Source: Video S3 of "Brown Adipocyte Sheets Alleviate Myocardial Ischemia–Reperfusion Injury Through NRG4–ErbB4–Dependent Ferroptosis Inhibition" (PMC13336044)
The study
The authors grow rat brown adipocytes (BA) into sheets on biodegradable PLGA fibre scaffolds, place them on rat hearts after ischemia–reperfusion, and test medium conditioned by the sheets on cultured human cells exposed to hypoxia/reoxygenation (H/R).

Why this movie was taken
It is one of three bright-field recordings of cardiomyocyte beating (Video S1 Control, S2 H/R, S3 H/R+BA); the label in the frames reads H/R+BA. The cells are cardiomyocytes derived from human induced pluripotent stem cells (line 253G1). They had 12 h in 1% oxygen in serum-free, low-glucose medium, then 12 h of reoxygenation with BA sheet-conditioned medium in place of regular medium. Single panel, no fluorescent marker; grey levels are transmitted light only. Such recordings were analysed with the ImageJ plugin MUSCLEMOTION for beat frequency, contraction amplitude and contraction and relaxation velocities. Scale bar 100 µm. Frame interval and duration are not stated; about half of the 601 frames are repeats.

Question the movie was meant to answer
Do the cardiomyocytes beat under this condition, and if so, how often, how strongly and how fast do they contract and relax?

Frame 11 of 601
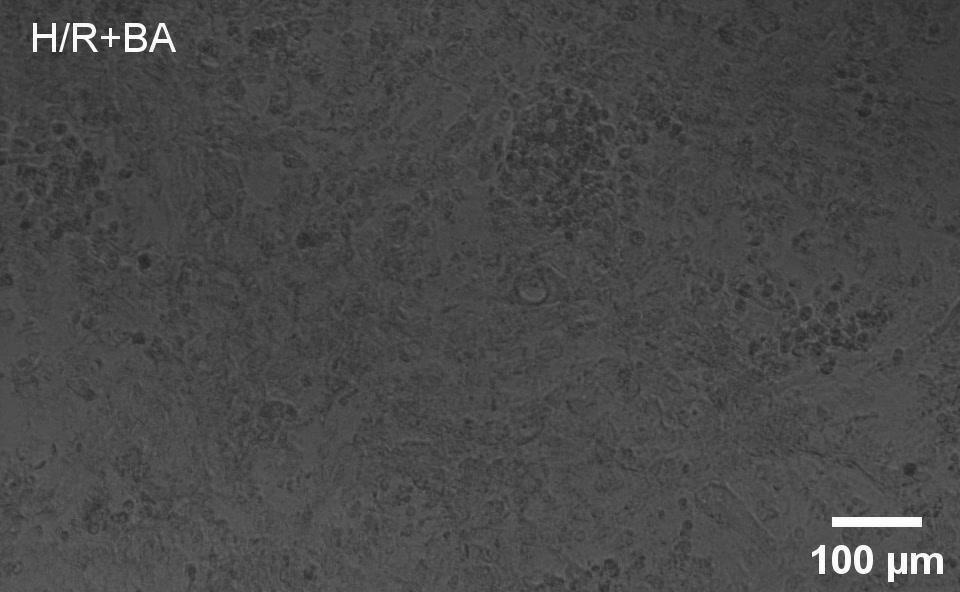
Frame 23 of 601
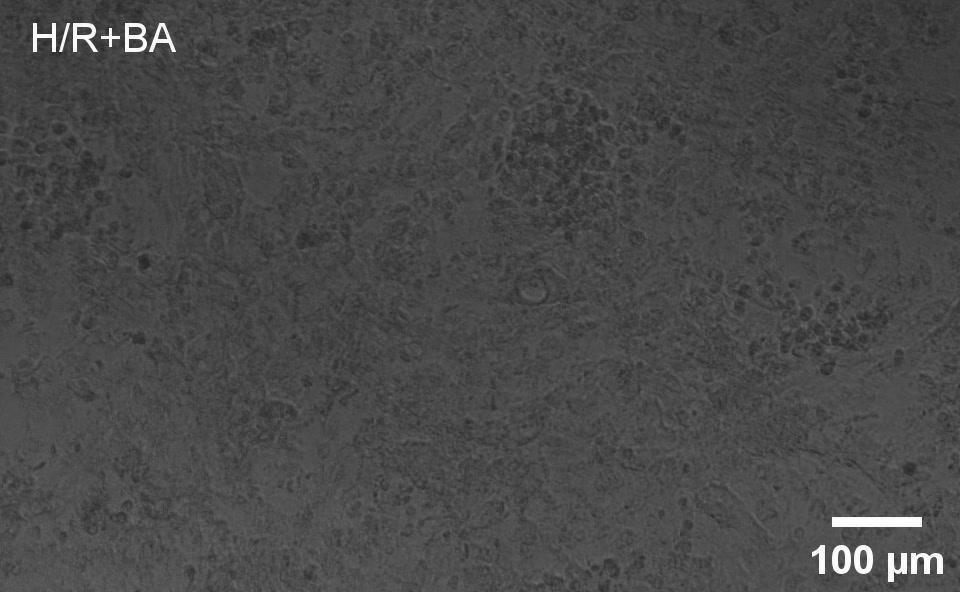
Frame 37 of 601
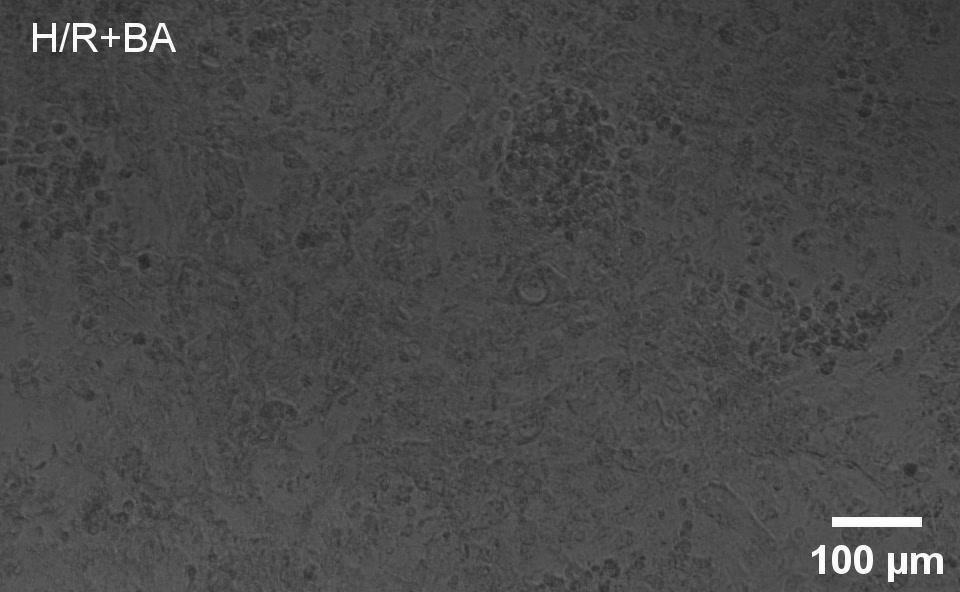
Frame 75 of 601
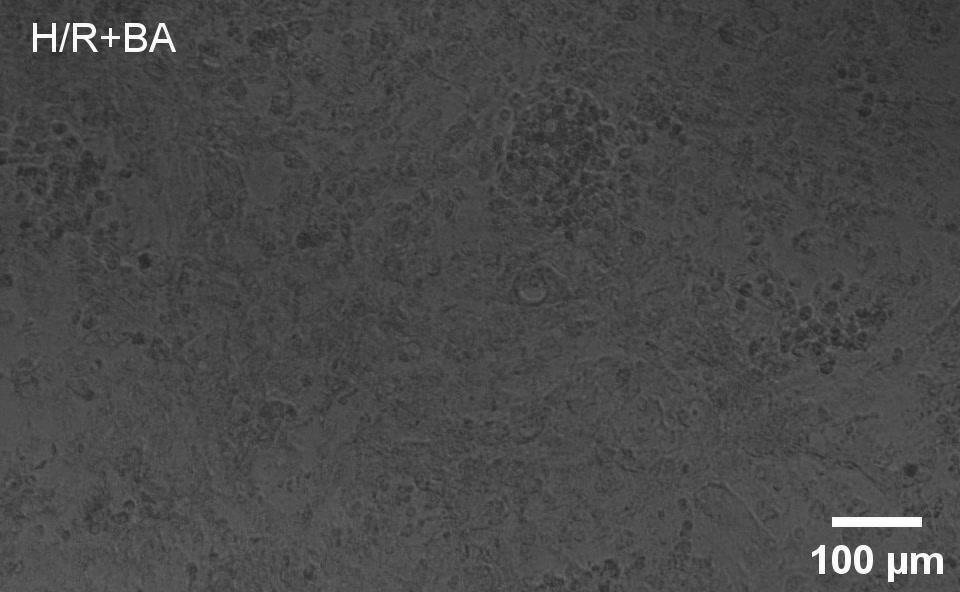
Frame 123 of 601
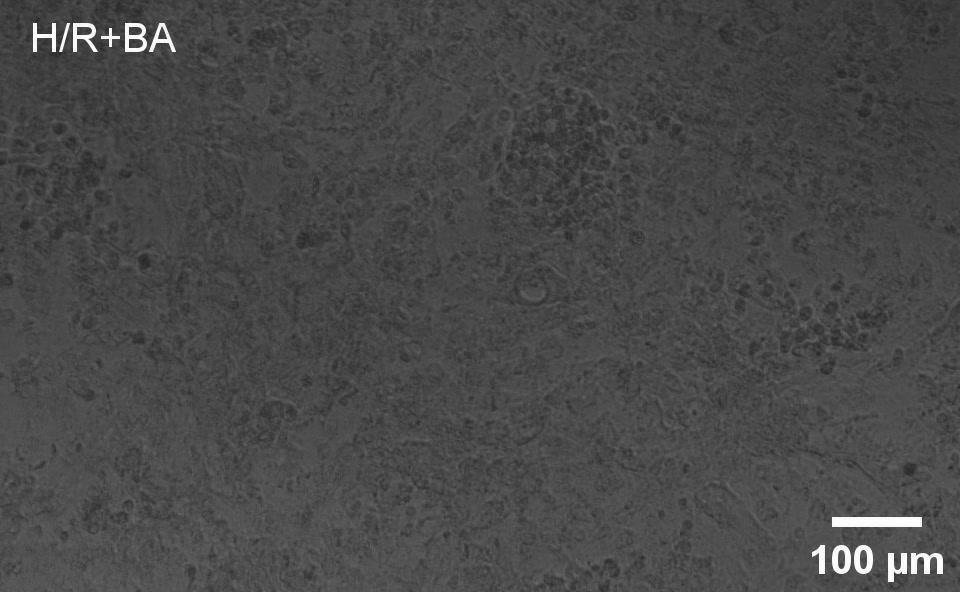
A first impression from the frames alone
The regional lead of the ribbed cells may be too long for ordinary conduction. Seen: in every beat the ribbed cells are ahead. At frame 227 they have made more than half of their shift while the distant cells have made about a quarter; at frame 335 the figures are about three-quarters and 40%. At half shortening the lead is 2-3 frames. Inference: if the 107-frame cycle is an ordinary 20-60 beats per minute, 2-3 frames is a few tens of milliseconds. That gives an apparent speed of only about 1-2 cm/s, slower than usually reported for well-coupled hiPSC-cardiomyocyte layers. The lead may therefore reflect faster or less loaded shortening in the ribbed cells, or slowed conduction after H/R, and not simply their nearness to a pacemaker. My notes on the Control movie found no comparable regional lead. The frame time is unknown and repeated frames limit timing to about two frames, so the speed is conditional.

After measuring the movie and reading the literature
One heart-cell patch always beats slightly early
In one movie of oxygen-stressed human heart cells, a patch on the left started all five measured beats about 40 thousandths of a second before the cells to its right, and most of that delay appears near the patch's edge instead of building up evenly across the dish.

What cannot be said comes first. There is no voltage, calcium or pacing record, so the cause is untested; and with one movie per condition the finding cannot be tied to hypoxia or to the conditioned medium.

The early patch itself is real. Using unique frames only, I found that cells on the left, around the pale cell-poor spot, begin 5 of 5 measured beats ahead of those between the large central cell and the right-hand rounded cluster, by 37 ms at 10% of the movement and 49 ms at half. At frame 227 the patch has made 55% of its shift and the distant cells 31%; at frame 335, 73% and 54%. The reader's order is right, the distant fractions too low.

The missing frame time can be recovered: Fig. 3b plots the same 7, 5 and 6 beats on a 10 s axis, about 34 ms per unique frame. The reader's conditional speed is then about 1 cm/s, below the 9-11 cm/s of paced control layers (PMC7844414) and the roughly 4-6 cm/s of an electrode study (PMC9792238).

But that average assumes evenly accumulating delay. Cells just past the border lag by more than 15 ms in 16 of 16 pixel rows, and as much as cells 300 um further on. A step beats a ramp in all five beats over the tall band, yet in only three of five at onset over the narrower band. Control also prefers a step, but of 13-15 ms and without a stable position. So the size and fixed position, about 40 ms, are what stand out. Rise times are similar on both sides, so faster shortening explains little.

The simplest reading is delayed excitation across a weakly coupled border, at about even odds. Fig. 3h shows patchy troponin staining in this condition, which fits but is another field. The strong rival is mechanical: neighbouring areas on stiff dishes start tens of ms apart despite near-uniform action potentials (PMC9299844). Some border blocks here are visibly dragged the wrong way first, although removing such blocks leaves the jump unchanged.

Control lacks the lead in the same boxes but has one local difference of 35 ms; H/R moves too weakly to test. The paper reports only whole-field values. This is a modest new case of a known kind. Voltage mapping across the border, paced from each side, would decide: a step that reverses with pacing side means conduction delay; a uniform upstroke means mechanics.

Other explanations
1. Mechanical unevenness with near-simultaneous excitation (unequal excitation-contraction delay, load, adhesion), about 37%. For: PMC9299844, PMC7511828; 10 border blocks (x330-390, y330-390) first move the opposite way (dip 11%) and register 40 ms late, as do 30 lower-left blocks; later relaxation in the patch. Against: removing blocks with dips above 6% leaves the jump at 37-39 ms. Not excluded: needs voltage or calcium.
2. Faster or less loaded shortening in the ribbed cells (reader), about 5%: rise times nearly equal; may add about 10 ms at half-rise.
3. Uniformly slow conduction after H/R, about 5%: step usually fits better than ramp, but not in every test.
4. Artefact (repeats, rolling shutter, codec, drift), under 2%: unique frames, five beats and two methods agree, not in the same boxes of Control.
5. Independent phase-locked pacemakers, under 3%: fixed lead despite interval variation.

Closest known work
Nearest: PMC9299844 (opened): grid-mapped hiPSC-CM contraction on rigid substrates; adjacent squares differ in start time (50% level), spread IP90 38 ms, despite near-homogeneous action potentials. Same: label-free local timing differences of tens of ms. Left as new: only a ~40 ms, beat-fixed offset concentrated at one border, in one H/R+BA field.
PMC7511828 (opened): contraction order need not follow electrical order. Differs: untreated sheets, field potentials.
PMC9792238 (opened): delay between 200-um electrodes rises from 3.41 to 5.17 ms in hypoxia (about 5.9 to 3.9 cm/s, my conversion), still slower after reoxygenation. Differs: electrical, no movement map.
PMC7844414 (opened): paced control conduction 9.1-11.4 cm/s.
PMC9830584 (opened): maps mechanical waves optically; no matching delay found in the passages read.
PMC10891142 (abstract opening only): simulated delays between uncoupled myocytes.

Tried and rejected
Uniform ramp (loses most but not all tests). Step preference as evidence by itself (Control prefers a step too). Late border cells as activation around a block: opposite pre-dip, probably dragged. Plane-fit speeds of 2.4-3.1 cm/s as conduction velocities: R2 0.05-0.24. H/R specificity: one movie per condition, H/R untestable, Control local differences up to 35 ms. Largest automated split (103 ms, lower left): lies in a region with pre-dips, discarded.

